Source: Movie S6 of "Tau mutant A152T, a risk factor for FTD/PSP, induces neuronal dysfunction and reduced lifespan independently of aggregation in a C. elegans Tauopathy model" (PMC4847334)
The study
The authors make C. elegans strains expressing full-length human tau (2N4R) in all neurons, either wild-type or with the A152T mutation, at lower or higher levels, and compare them with non-transgenic worms.

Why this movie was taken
It is one of a set of four comparing mitochondrial transport between strains. This worm is from the line with the lower level of wild-type tau (Tau wt-lo). GFP carrying a mitochondrial localization signal labels mitochondria in mechanosensory (touch) neurons; it is shown in grey, with mitochondria bright. Single panel, one stretch of neuronal process running horizontally; the cell body is out of view to the left. Live adult, anaesthetised in 2-3 mM levamisole, 63x epifluorescence. Recordings were made at 3 frames per second for 2.5 min; the movies are displayed at 10x speed. Scale bar 5 µm. White and pink arrows were added by the authors. Worm age (day 1 or day 3 of adulthood) and region of the process (proximal or middle) are not stated.

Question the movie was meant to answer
Do mitochondria move along the process in this strain, and if so in which direction, how far and in what manner?

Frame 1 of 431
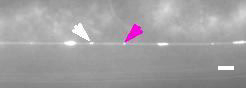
A touch neuron of a living worm sends a long, thin process along the body wall, and its mitochondria must be distributed far from the cell body to supply ATP and buffer calcium locally. In these neurons the process is packed with microtubules, mostly plus-end-out. Kinesin-1 therefore carries mitochondria away from the soma (anterograde) and dynein brings them back, while many stay docked for long periods. Human tau binds the same microtubules and could obstruct motors or alter the tracks; this strain carries wild-type tau at the lower level, so the recording asks how much transport persists in its presence.

Mitochondrial GFP shows separate organelles strung in single file, roughly 6 to 15 µm apart. Some are elongated, about 3 to 4 µm, including the bright one just on the soma side of the white arrow; these may be single mitochondria or unresolved clusters. Others are small, near 1 µm or less, including the two the authors marked, presumably as ones to follow. The faint signal joining them is probably GFP not imported into mitochondria, and it outlines an unbroken process. Mitochondria have thus reached this stretch, but one frame cannot tell docked from moving ones, nor reveal any effect of tau.

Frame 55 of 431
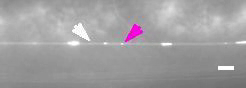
The neuron is moving small mitochondria both ways along one stretch of process, so lower-level wild-type tau has not abolished either direction of transport here. The large mitochondria all shift about 1 µm distally together, keeping their spacing, so this is the worm or process slipping and they are effectively docked.

Relative to them, the white-marked mitochondrion creeps about 2.2 µm away from the soma in nearly 18 s, near 0.1 µm/s and slowest in the middle, while the pink-marked one stays still. Between the last two frames the white-marked one then lies about 0.8 µm farther out and the pink-marked one about 1.5 µm closer to the soma. The docked mitochondria and surrounding tissue step distally at the same instant, by several seconds' worth of slip, so the recording probably skips a few seconds here: the opposite directions are real, but no speed can be taken from this step. An unmarked small one farther out advances about 3 µm anterogradely in the first 9 s, then stops.

Kinesin-1 probably drives the outward movements and dynein the inward one. The pauses could reflect motor detachment, opposing motors, docking or tau on the track; one tau worm cannot tell which.

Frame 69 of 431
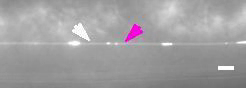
The two marked mitochondria are closing on each other, so the process is carrying cargo in both directions within the same few micrometres. Measured against the docked large mitochondria, which slip only about 0.2 µm distally, the pink-marked one moves about 2 µm toward the soma in 4.7 s. It keeps a nearly constant 0.4 µm/s, as expected for sustained, probably dynein-driven transport. The white-marked one continues outward about 0.7 µm, mostly in the first 2 s, then slows to a creep.

The gap between them shrinks from about 5 to 2.5 µm, so the white-marked mitochondrion slows before any contact and collision cannot be the cause. Loss of engaged kinesin, opposing dynein, a microtubule end or local tau could each slow it. Touch neurons contain many overlapping microtubules, so the two may be on separate tracks. The farther small mitochondrion stays stopped, consistent with a longer pause or docking.

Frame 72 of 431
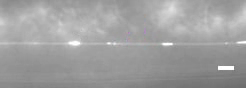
The pink-marked mitochondrion keeps running toward the soma while the white-marked one has now essentially paused, so the retrograde cargo alone is closing the gap. Against the docked large mitochondria, which slip by only about 0.1 µm, the pink-marked one covers roughly 0.7 µm in about 1 s. That is somewhat faster than its earlier 0.4 µm/s, but over so short an interval the difference may not be a real acceleration. The white-marked one moves no farther than this shared slip.

The centres are now about 1.7 µm apart and still resolve as two spots, so there is no sign of contact or fusion yet. One mitochondrion running while its neighbour sits still suggests that the pause is local to that organelle, its motors or its track, rather than a general stop in transport, for example from loss of ATP. Whether the moving one will pass, stop or join the paused one is still open.

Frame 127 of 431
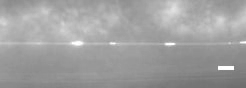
The two marked mitochondria have met and become one unresolved spot, which then shifts both ways along the process. They join within about 3 s. Measured against the docked large mitochondria, which slip together by nearly 1 µm distally, the joined spot creeps about 0.8 µm toward the soma over the next 6 s. It lingers briefly, then returns about 0.7 µm outward in the last 9 s.

This averages only about 0.1 µm/s, slower than the pink-marked one's earlier run. The reversal probably reflects a changing balance between dynein and kinesin-1, with cargo linked or simply moving side by side.

The spot is most compact midway and about 2 µm long at the end, with a dimmer distal part, so contact or overlap explains it as well as membrane fusion. Fusion would require the pair to stay together; re-separation would argue against it. The farther small mitochondrion remains stationary, strengthening the case for docking or a long pause.

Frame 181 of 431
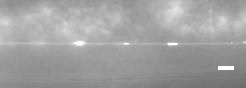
The joined pair now travels outward as one unit, so anterograde transport has prevailed over the retrograde run that brought the pink-marked mitochondrion here. Against the docked large mitochondria, which slip together by about 0.7 µm distally, it advances roughly 3.5 µm in 18 s. It starts at about 0.25 µm/s, slows to about 0.1 µm/s for 3 to 4 s, resumes at nearly 0.3 µm/s, then settles at about 0.2 µm/s without stopping or reversing. Kinesin-1 is probably dominant, with intermittent engagement or drag from dynein or tethers causing the uneven pace; tau on the track is another candidate, untestable here.

No second mitochondrion is left behind or pulls ahead. The spot stays about 2 µm long or slightly less, and its earlier dim distal part is no longer distinct. Shared movement without re-separation favours a stable physical link or membrane fusion over a chance crossing, but only mixing of matrix contents would prove fusion.

The farther small mitochondrion still moves only with the slip, remaining effectively docked.

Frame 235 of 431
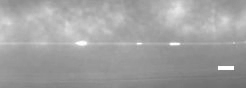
The joined pair continues its anterograde run, now at a much steadier pace, so outward drive is sustained for the whole 18 s. Measured against the docked large mitochondria, which slip together by about 0.6 µm distally, it advances another 3.4 µm. It covers roughly 0.4 to 0.7 µm in every 3 s, close to 0.2 µm/s, without a clear stall or reversal.

Kinesin-1 alone usually moves faster than this, so the motors are probably working against drag, opposing dynein or obstacles such as tau, or making brief pauses averaged out here. The slow pace cannot be assigned to tau without the control worm.

The pair has now stayed one compact spot, near 2 µm long, for about 50 s, further favouring fusion or a firm link. It is closing on the next docked large mitochondrion, still about 8 µm away edge to edge. The farther small mitochondrion moves only with the slip.

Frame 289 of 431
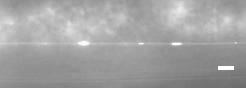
The joined pair has stopped its anterograde run and stays paused for the full 18 s, so the steady outward drive of the last interval has ended. The docked large mitochondria slip distally by about 0.7 µm and the pair moves only about as far. Its gap to the next large mitochondrion therefore holds near 8 µm, with any lag of about 0.2 µm within measurement error.

The pair stopped well short of that neighbour, so a collision with it cannot be the cause. Kinesin-1 may have disengaged, dynein may be balancing it, or a tether or tau on the track may be holding the organelle. The earlier pause was clearly local because another mitochondrion was still running. Here nothing visible is moving, so a wider lull in transport cannot be excluded.

The pair remains one spot just under 2 µm long, about 70 s after joining, and the pause has not separated it. This again favours a firm link or fusion. Whether it has docked or will resume is open.

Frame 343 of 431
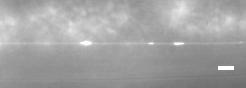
The joined pair has resumed its anterograde run, so the stop was a long pause rather than permanent docking. Measured against the docked large mitochondria, which slip together by about 0.6 µm distally, it stays put for the first 6 s, then creeps outward by about 0.4 µm in 3 s. It then covers about 2.3 µm in the last 9 s, at 0.2 to 0.3 µm/s without reversing.

The return to roughly its pre-pause speed suggests kinesin-1 re-engaged, or a tether or opposing dynein released; passage past tau on the track is equally possible. The pair is still one spot just under 2 µm long, again favouring fusion or a firm link, and is now about 6 µm from the next large mitochondrion.

The farther small mitochondrion, dim and near the edge of view, seems to jump nearly 1 µm outward in the last 3 s. If real, its earlier stillness was a long pause, not stable docking.

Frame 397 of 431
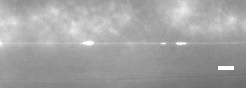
The joined pair keeps running outward at an uneven pace, so anterograde drive persists while being interrupted. Measured against the docked large mitochondria, which slip together by about 0.6 µm distally, it advances a little over 3 µm. It moves at about 0.2 µm/s for 9 s, then slows to under 0.1 µm/s for about 5 s. It next lies about 0.7 µm farther out from one frame to the next, just as the docked mitochondria and surrounding tissue also step distally. The recording probably skips a few seconds there, so this step is not evidence of a fast burst; the pair may simply have kept its usual pace. In the remaining 4 s it advances only slowly. The slowing could come from drag, opposing dynein or obstacles, possibly tau.

The pair is still almost 3 µm short of the next large mitochondrion when it slows, so contact again cannot explain this. It remains one spot over 100 s after joining, further favouring fusion or a firm link.

The farther small mitochondrion moves outward about 1 µm beyond the slip before leaving view, supporting its earlier jump: its stillness was a long pause. Another mitochondrion appears at the soma-side edge; slip alone could bring it in.

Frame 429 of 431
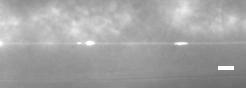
The joined pair speeds up and reaches the next large docked mitochondrion, while a small mitochondrion separates from the large one on its soma side and heads back toward the soma. Both directions of transport therefore persist to the end of this recording despite lower-level wild-type tau.

The pair begins slowly, then covers about 2.5 µm in 5 s, its fastest sustained run at nearly 0.5 µm/s. Kinesin-1 probably meets less drag or opposition here. On contact the two become one unresolved organelle about 4 µm long, formerly 3.4 µm. This is less than their lengths end to end, so they probably overlap; tethering or the start of fusion is also possible, and a few seconds of contact cannot tell.

At nearly the same moment, the soma-side mitochondrion shortens from about 4 to 3 µm as the small one bulges from its tapered end and moves about 1 µm retrogradely in about 3 s, probably on dynein. Fission fits, but so does departure of a separate mitochondrion parked against it: that end was already tapered in the first frame, and the taper goes when the small one leaves.

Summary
The touch neuron supplies its long process by keeping large mitochondria docked while motors carry small ones along microtubules, probably kinesin-1 outward and dynein toward the soma. The docked mitochondria kept their spacing and slipped together about 6 µm distally, so all distances here are measured against them. The recording probably skips a few seconds at about 18 s and 128 s, where everything steps at once, so sudden jumps there are not fast runs and later times are minimum values. In the first 24 s, the white-marked mitochondrion moved about 4 µm outward and the pink-marked one about 4.5 µm toward the soma, all of it late. They met at about 26 s. The joined pair crept toward the soma, reversed at about 33 s, and travelled outward at about 0.2 µm/s until 78 s. It paused until about 103 s, then resumed at an uneven pace and reached the next docked mitochondrion at about 140 s, a net outward journey of roughly 15.5 µm. A farther small mitochondrion moved outward, paused for about 100 s and moved outward again. At the end, a small mitochondrion left the soma-side docked one and headed back toward the soma.

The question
Yes, mitochondria move in both directions in this worm. The movie answers clearly for this stretch of process, but only partly for the strain. Frames 1 to 72 show opposite movements of about 4 to 4.5 µm. Frames 127 to 429 show the joined pair's net anterograde travel of about 15.5 µm, with frames 235 to 289 showing most of its long pause. Movement is intermittent: creeping near 0.1 µm/s, runs near 0.2 to 0.5 µm/s, stops and one clear reversal. Most of the bright mitochondrial signal stays docked. In the non-transgenic movie of the same set, small mitochondria also move intermittently, pause and reverse among docked ones, so these features do not by themselves indicate a tau effect. One worm per strain, with age and region unstated, cannot give the fraction moving or compare the strains.

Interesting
1. Two oppositely moving mitochondria met and then travelled as one for nearly 2 min, so the retrograde one's cargo was carried back outward. This could be fusion or tethering. A lasting link is likely; fusion is uncertain. Photoactivating matrix GFP in one partner would test content mixing, as would repeating this in *fzo-1* or *eat-3* mutants.

2. Docked mitochondria may exchange material with mobile ones: the pair joined one, while another shortened from about 4 to 3 µm as a small one left. Contact and departure are clear; fusion and fission are not. In the non-transgenic movie, a small mitochondrion reaches a docked one and, seconds later, one leaves from its other side, so such contacts may be only brief. Longer super-resolution recordings, matrix photoactivation and *drp-1* mutants could separate fission from the departure of a parked neighbour.

3. The pair slowed or paused before it touched the next docked mitochondrion, and its longest pause occurred about 8 µm away. Local track features, tau or motor switching could cause this; I am confident only that contact did not. Imaging labelled tau and microtubule ends together with mitochondria, in transgenic and control worms, would test whether stops recur at particular sites.

